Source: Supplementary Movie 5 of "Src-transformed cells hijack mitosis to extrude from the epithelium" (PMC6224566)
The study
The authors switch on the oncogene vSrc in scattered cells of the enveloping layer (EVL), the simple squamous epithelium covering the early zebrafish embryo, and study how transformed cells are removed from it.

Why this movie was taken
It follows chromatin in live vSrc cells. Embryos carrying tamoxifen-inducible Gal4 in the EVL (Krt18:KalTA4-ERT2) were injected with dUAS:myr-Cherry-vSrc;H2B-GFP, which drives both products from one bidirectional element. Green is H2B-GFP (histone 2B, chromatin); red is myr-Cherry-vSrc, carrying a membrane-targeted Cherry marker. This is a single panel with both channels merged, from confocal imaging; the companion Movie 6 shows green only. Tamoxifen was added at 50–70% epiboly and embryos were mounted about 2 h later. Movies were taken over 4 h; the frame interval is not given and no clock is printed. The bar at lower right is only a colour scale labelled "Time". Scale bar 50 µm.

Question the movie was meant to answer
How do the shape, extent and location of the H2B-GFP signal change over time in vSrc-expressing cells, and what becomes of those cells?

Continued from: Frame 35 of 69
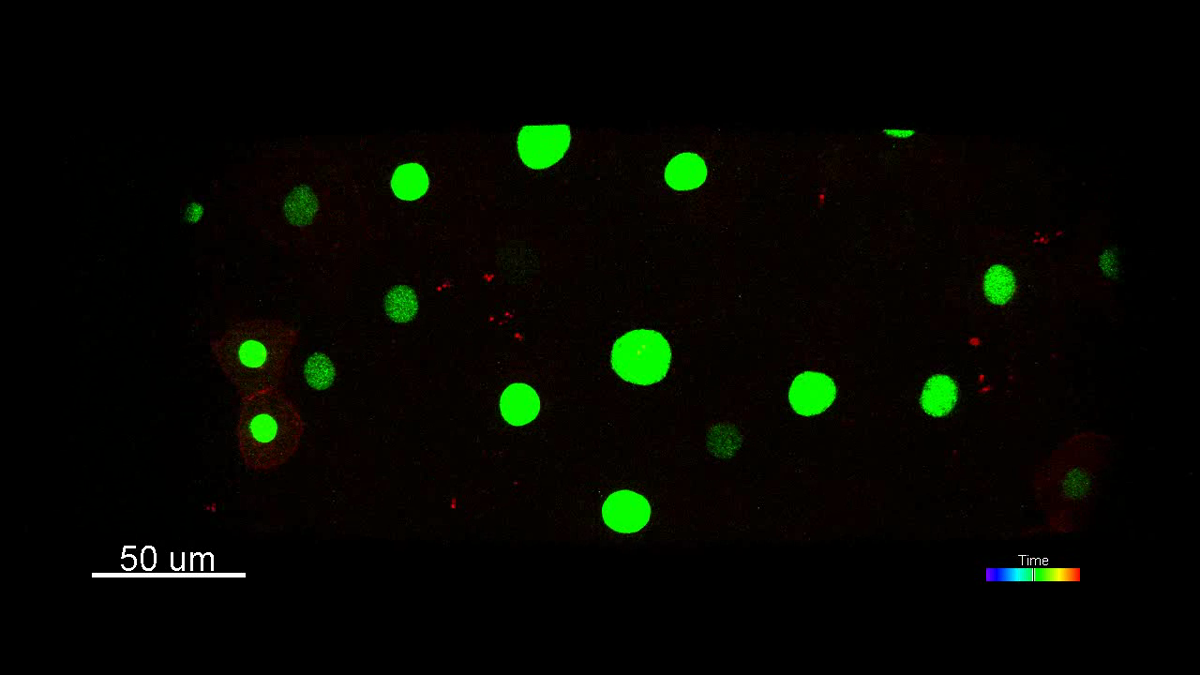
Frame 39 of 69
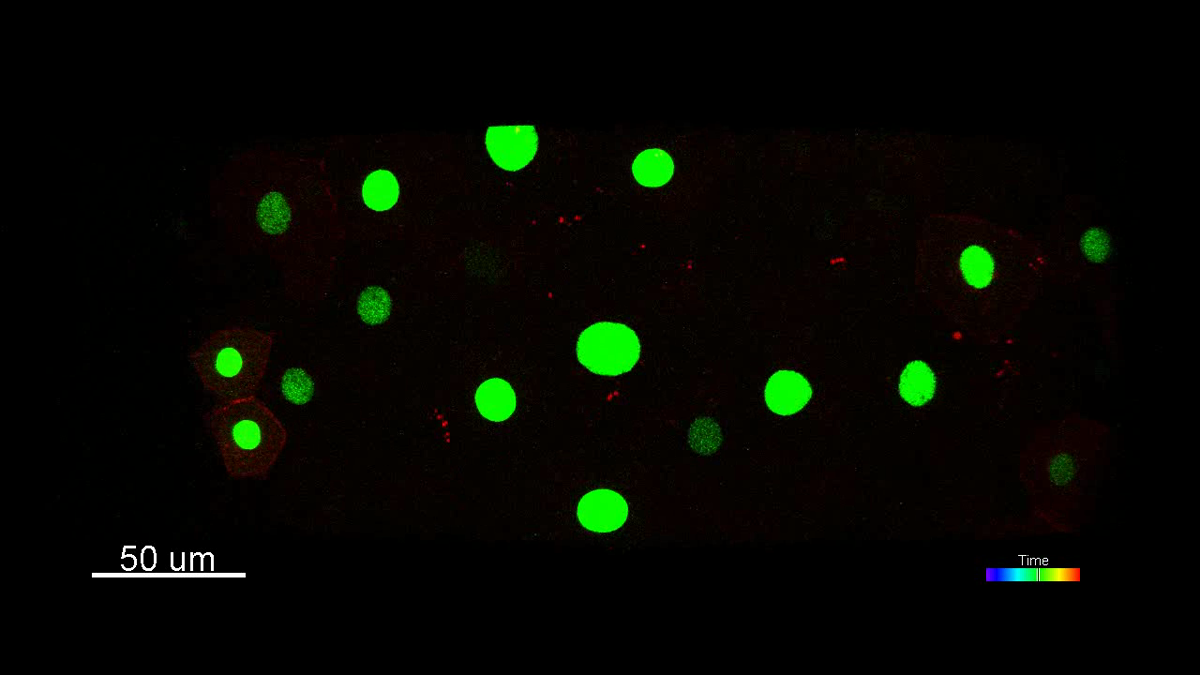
The vSrc cells stay in interphase, and their visible progress is product accumulation and settling after division. The two daughters of the first division keep 9 µm nuclei about 24 µm apart. The lower cell widens from about 21 to 26 µm and takes on straighter sides, while their shared border keeps a bright line of myr-Cherry-vSrc, so both are probably re-fitting into the sheet rather than being squeezed out.

Near the incoming edge, one cell's grainy nucleus fills toward saturation as a faint polygonal Cherry outline about 40 µm across appears around it. A similar outline emerges around a dim nucleus on the outgoing side. Continued transcription and Cherry maturation fit, though edge cells also change focus as the embryo rolls. Both cells remain flat.

The second dividing or dying cell fades over several frames at the outgoing edge without fragmenting further, probably rotating out of view, so its fate stays unresolved.

The largest nucleus is slightly more oval, about 21 by 18 µm, but intact. Most Cherry puncta still jump between frames, while one larger spot travels with the sheet and may be cell-bound.

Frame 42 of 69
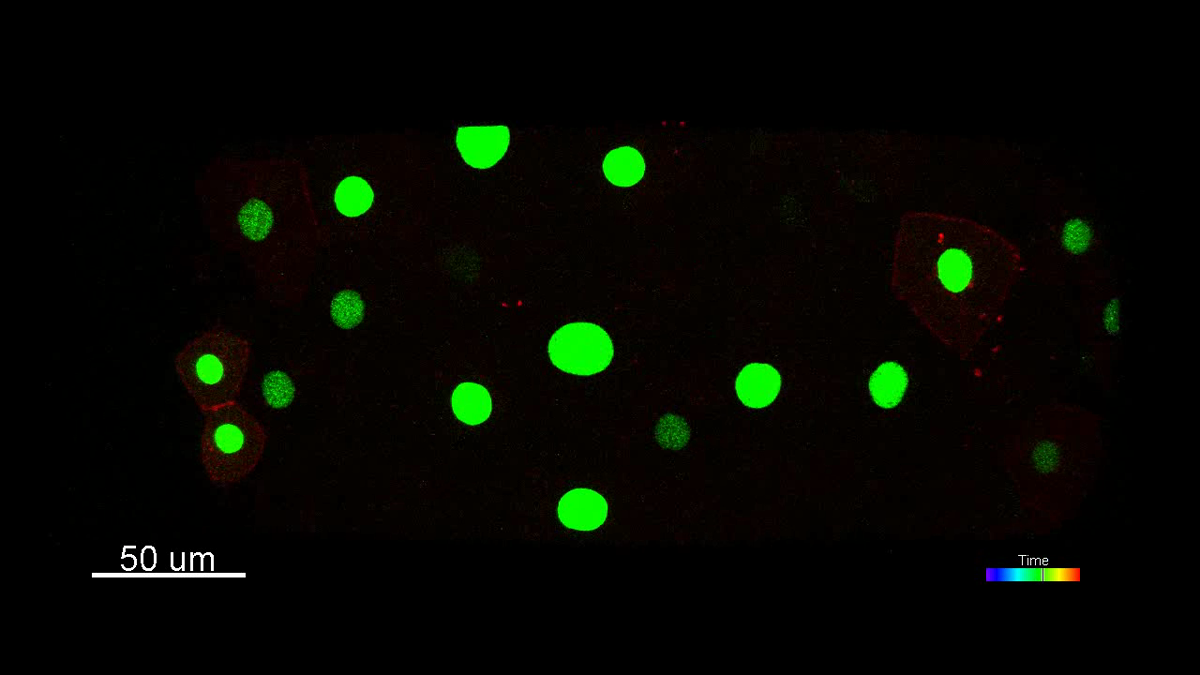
The transformed cells remain in interphase and in the sheet, and the main change is that one vSrc cell near the incoming edge becomes clearly outlined. Its straight-sided myr-Cherry-vSrc border, faint before, brightens over three frames to enclose about 42 by 46 µm, while its nucleus becomes uniformly filled but stays intact. Continued expression and Cherry maturation probably contribute, as does better focus as the embryo rolls. Either way, the cell is still broadly spread, with no sign of constriction or extrusion.

The earlier daughters keep smooth nuclei about 24 µm apart and a bright shared border. The lower cell now looks about 21 µm wide again, so the widening I read as re-fitting into the sheet was not sustained; tilt at the outgoing edge could explain both changes.

The largest nucleus holds at about 21 by 18 µm. The larger Cherry spot no longer clearly follows the sheet, which weakens my suggestion that it was cell-bound.

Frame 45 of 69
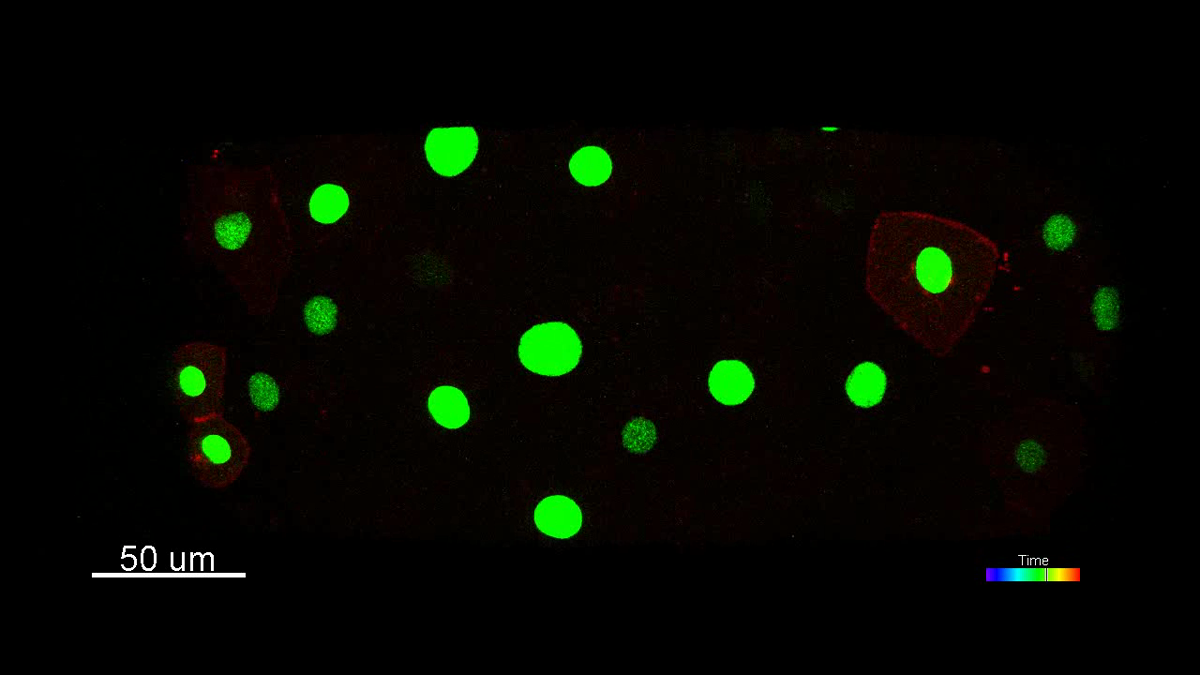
The transformed cells remain in interphase, and the clearest progress is further build-up of myr-Cherry-vSrc at the membrane of the cell near the incoming edge. Its border and interior haze brighten steadily while it keeps the same straight-sided area, about 43 by 47 µm. Better focus contributed to earlier brightening, but a gain with little change in position favours continued expression and Cherry maturation. More vSrc has therefore not yet made this cell constrict, round up or leave the sheet, and its nucleus stays whole. The Cherry puncta that overlapped it now lie mostly outside its border, supporting debris rather than its own vesicles.

The two daughters stay joined by a bright border, with nuclei still about 24 µm apart. The upper one looks narrower, about 17 against 23 µm, and both nuclei more oval, most simply from tilting at the outgoing edge. Above them, one grainy nucleus becomes slightly patchier and less regular, too little to call condensation. The largest nucleus is unchanged.

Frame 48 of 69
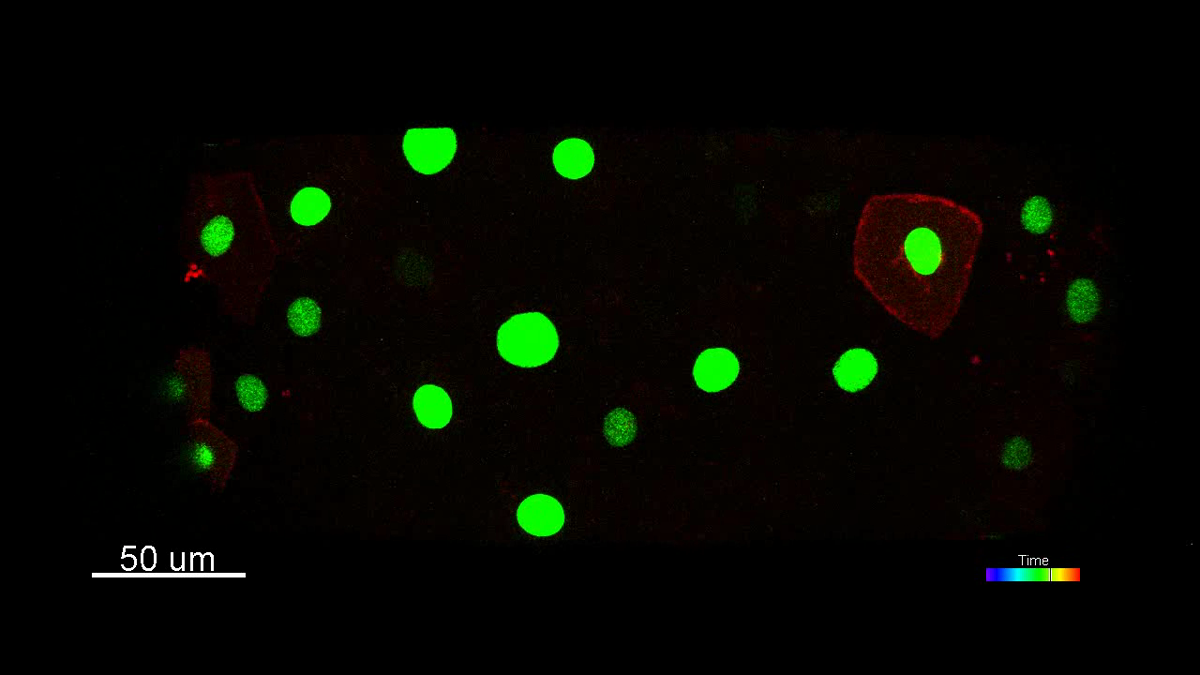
The cell near the incoming edge keeps adding myr-Cherry-vSrc while staying spread within the sheet. Its border and interior haze brighten again over three frames, yet it holds about 42 by 47 µm with straight sides and a compact nucleus. Small Cherry patches hug that nucleus, probably new protein passing through secretory or endosomal membranes. Rising vSrc therefore still brings no visible constriction, rounding or extrusion.

The two daughters lose H2B-GFP within about two frames at the outgoing edge: the upper nucleus becomes a faint blur, and the lower shrinks to a bright core with a fuzzy halo. Chromatin breakdown could look similar, but the outermost nucleus fades first and the Cherry-marked cells are cut off on the same side, so they are most likely rolling out of the imaged volume. Their fate is now hidden.

The patchy nucleus above them regains a smooth oval outline, which argues against condensation. The other established nuclei stay intact.

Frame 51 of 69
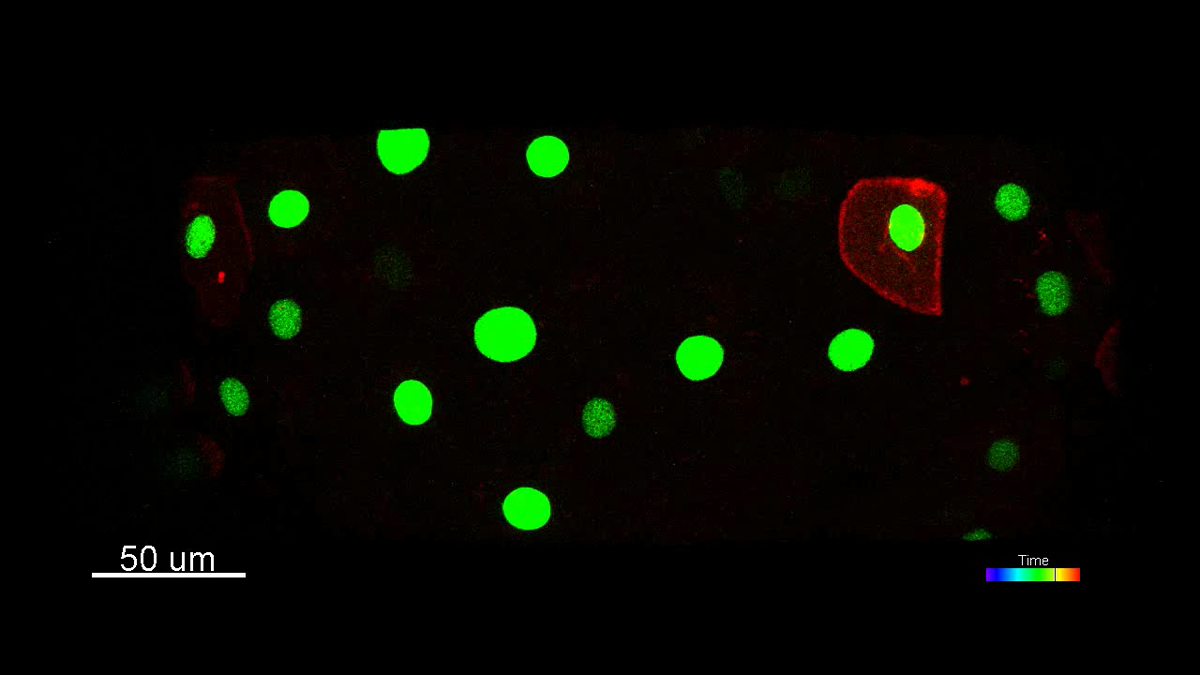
The strongly expressing vSrc cell near the incoming edge has probably begun to contract, the first visible shape response to rising vSrc. Over three frames it narrows from about 42 to 36 µm, mostly in the last frame, with little loss of height. Its area falls by about a tenth, and the side facing the incoming edge becomes nearly straight. Its membrane brightens, most strongly in a patch at one corner, as expected if myr-Cherry-vSrc is still accumulating and membrane is crowding or folding there.

Src-driven actomyosin tension could produce this. Nearby nuclei support a local pull: one beyond the straightened side comes about 3 µm closer, while one below lags the sheet's drift and separates from its other neighbour by about 4 µm. Tilt is less likely because nuclei nearer the edge do not narrow, though pushing by unlabelled neighbours remains possible. The cell's chromatin stays one compact oval, about 12 by 15 µm, so shape changes before any visible condensation. Extrusion is not yet evident.

The two daughters have now almost entirely left view; other established nuclei stay intact.

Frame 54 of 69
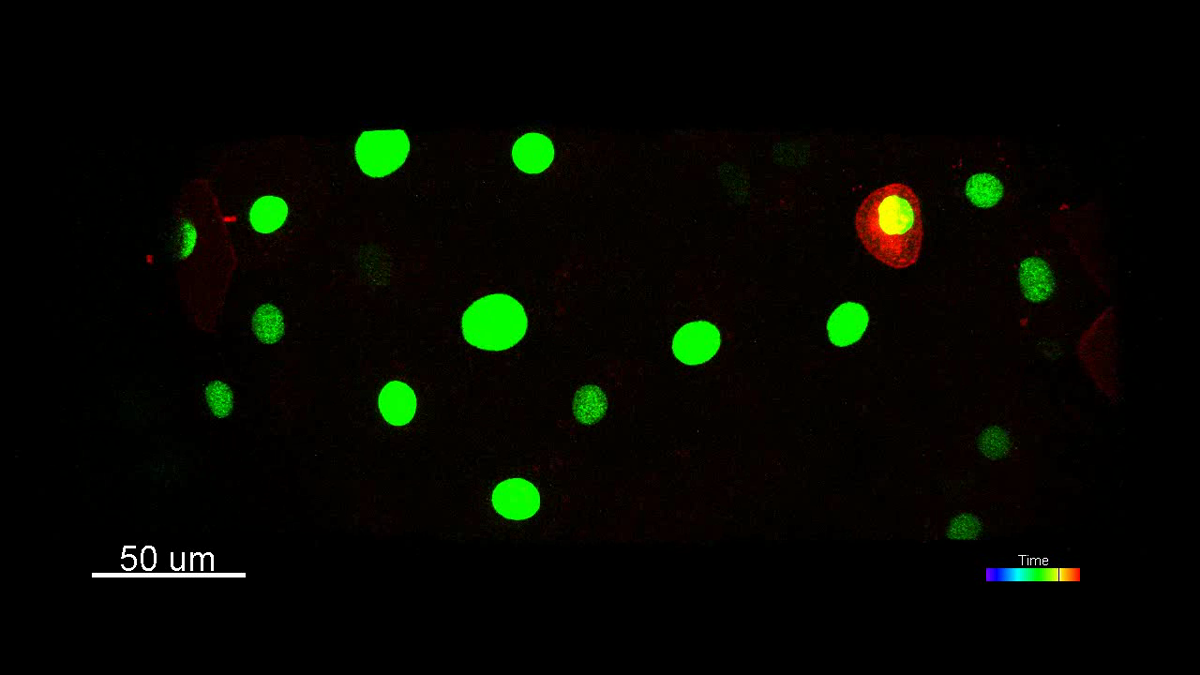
The strongly expressing vSrc cell abruptly contracts and has probably begun extrusion. It first narrows from about 36 to 30 µm, collapses within one frame to about 21 by 29 µm, then changes size little as its corners round off. It has lost more than half its visible area. Actomyosin tension with weakened junctions probably drives this.

The chromatin rounds from about 12 by 15 to 12 by 13 µm but remains one unfragmented mass. H2B-GFP in the cytoplasm becomes about twice as bright, yet its total barely changes, so the collapse probably concentrates histone that was already free into a thicker cell rather than releasing more from the nucleus. That total is only about a tenth of what the first cell released in mitosis, so the nuclear envelope has not opened as in prometaphase; earlier mitotic entry remains possible. Brighter myr-Cherry-vSrc fits the same thickening, and Cherry now overlies most of the nucleus, as expected if membranes gather around or above it. Contraction therefore precedes any visible apoptotic breakup.

Two neighbouring nuclei move about 5 µm closer, and the lower one elongates toward the cell, so the surrounding sheet is probably pulled or closing inward. Full detachment and its direction are unresolved.

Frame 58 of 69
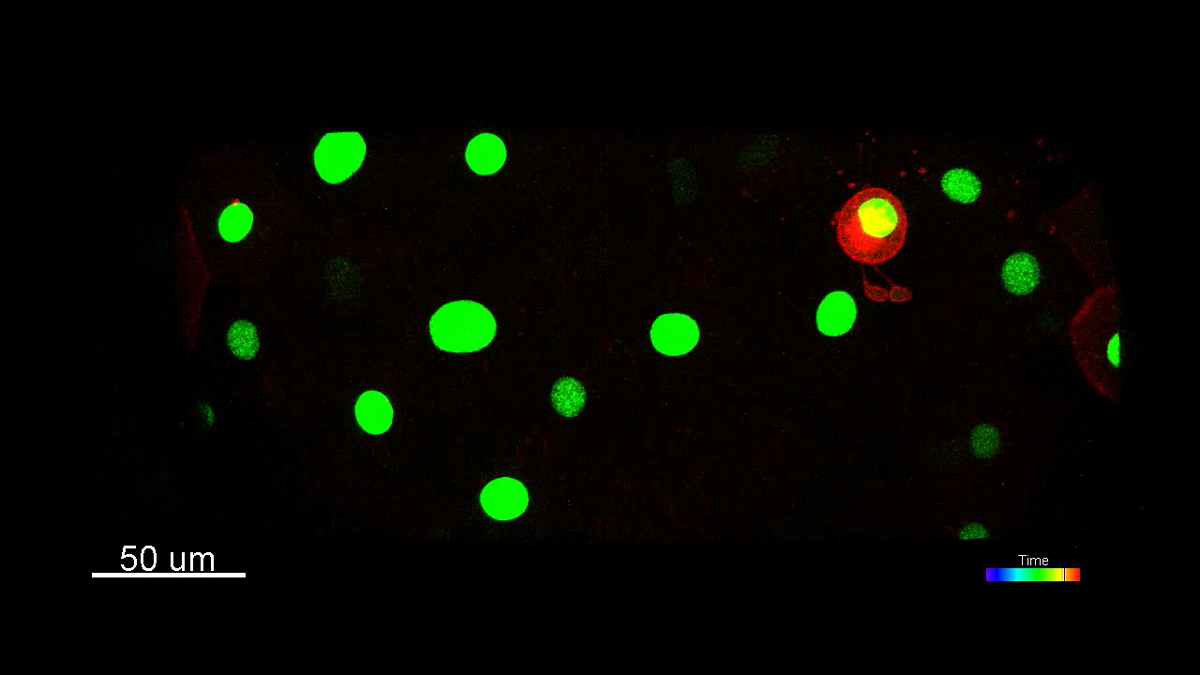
The contracted vSrc cell is finishing its rounding and is probably being extruded, now held to its surroundings only partly. Its outline evens from about 22 by 28 to 23 by 25 µm, so the fast collapse has given way to slow settling into a near-sphere. A membrane lobe marked by myr-Cherry-vSrc appears below it within one frame; a second follows, and both end up as bulbs about 8 µm long on thin stalks. They hold almost no H2B-GFP at first, then a weak signal no brighter on average than the cell's own cytoplasm, so they look filled with cytoplasm carrying some free histone rather than with nuclear pieces. They may be tethers stretched where the cell still adheres as it pulls away, or blebs that could pinch off, as apical pieces do when KRas-transformed zebrafish epidermal cells extrude basally (PMC8664939).

The chromatin stays one intact mass about 13 µm across and total cytoplasmic H2B-GFP is steady, so the cell sheds or stretches membrane without apoptotic-looking nuclear breakup. A nucleus still whole several frames after rounding also weakens mitotic entry.

The nucleus below comes about 5 µm closer while separating from its other neighbour, consistent with the sheet closing inward. More Cherry puncta lie nearby, perhaps shed membrane. Height is not visible, so detachment and its direction remain unproven.

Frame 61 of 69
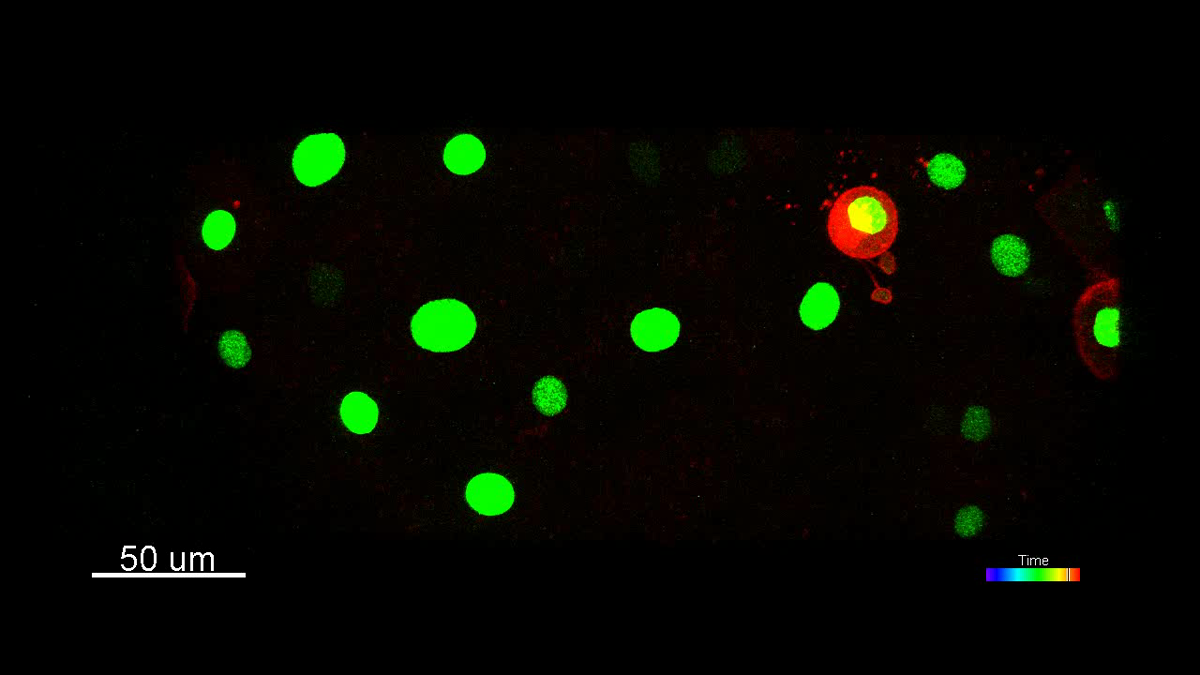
The rounded vSrc cell has stopped changing shape and stays partly tethered, while H2B-GFP builds up in its lobes. It holds at about 23 by 24 µm as one myr-Cherry-vSrc bulb is drawn back from roughly 9 µm away to the cell's edge. The other shrinks but remains on a stalk about 12 µm out. Retraction shows that at least this bulb was still connected, favouring tethers or dynamic blebs over completed shedding. H2B-GFP in the bulbs turns grainy, its brightest spots now more than twice the level of the cell's own cytoplasm. They therefore no longer look like simple samples of that cytoplasm; concentrated histone or small chromatin pieces are possible. The main chromatin remains one 13 µm mass, with no fragment seen breaking from it.

Neighbouring nuclei no longer come clearly closer, so inward pulling has slowed. The cell moves about 3.5 µm against roughly 6 µm for most nuclei, perhaps because its attachment is loosening; its height is still unknown.

A second vSrc cell, at the incoming edge, may be starting to contract. Its border rounds and brightens, its visible height falls from about 37 to 33 µm, and the border-to-nucleus gap from 12 to 7 µm. Cropping and tilt leave this uncertain.

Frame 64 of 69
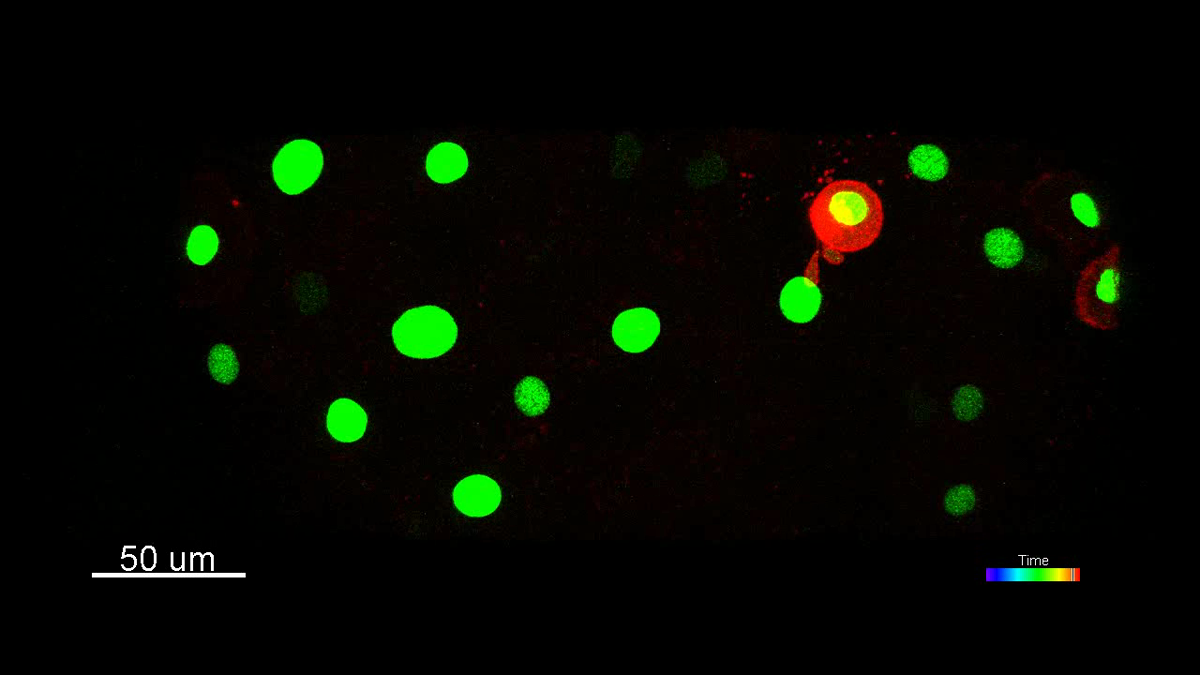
The rounded vSrc cell remains about 24 µm across, but its membrane is still active. The stalked bulb is drawn back to the cell edge within one frame, then a lobe extends toward the lower neighbour and becomes a cone about 12 µm long, its tip overlapping that cell's nucleus. This turnover favours dynamic blebs or contractile protrusions over shed fragments or passively stretched tethers. The tip must pass above or below the neighbour's nucleus, so part of the cell probably lies outside the sheet plane; which side is unclear. Its chromatin stays one mass of about 12–13 µm, slightly smaller than before, while the lobes still carry grainy H2B-GFP and the cell's cytoplasm brightens. With cell area nearly steady, histone may now be leaking from the nucleus, though continued synthesis or thickening could add to it. The cell now moves about 6 µm with the sheet, weakening my suggestion that its attachment was loosening.

The second vSrc cell, at the incoming edge, looks more likely to be contracting: its visible height falls from about 33 to 27 µm, while the nucleus of a flat vSrc neighbour comes roughly 11 µm closer. Its nucleus looks smaller and slightly irregular, but cropping and tilt prevent calling condensation. Other established nuclei remain whole.

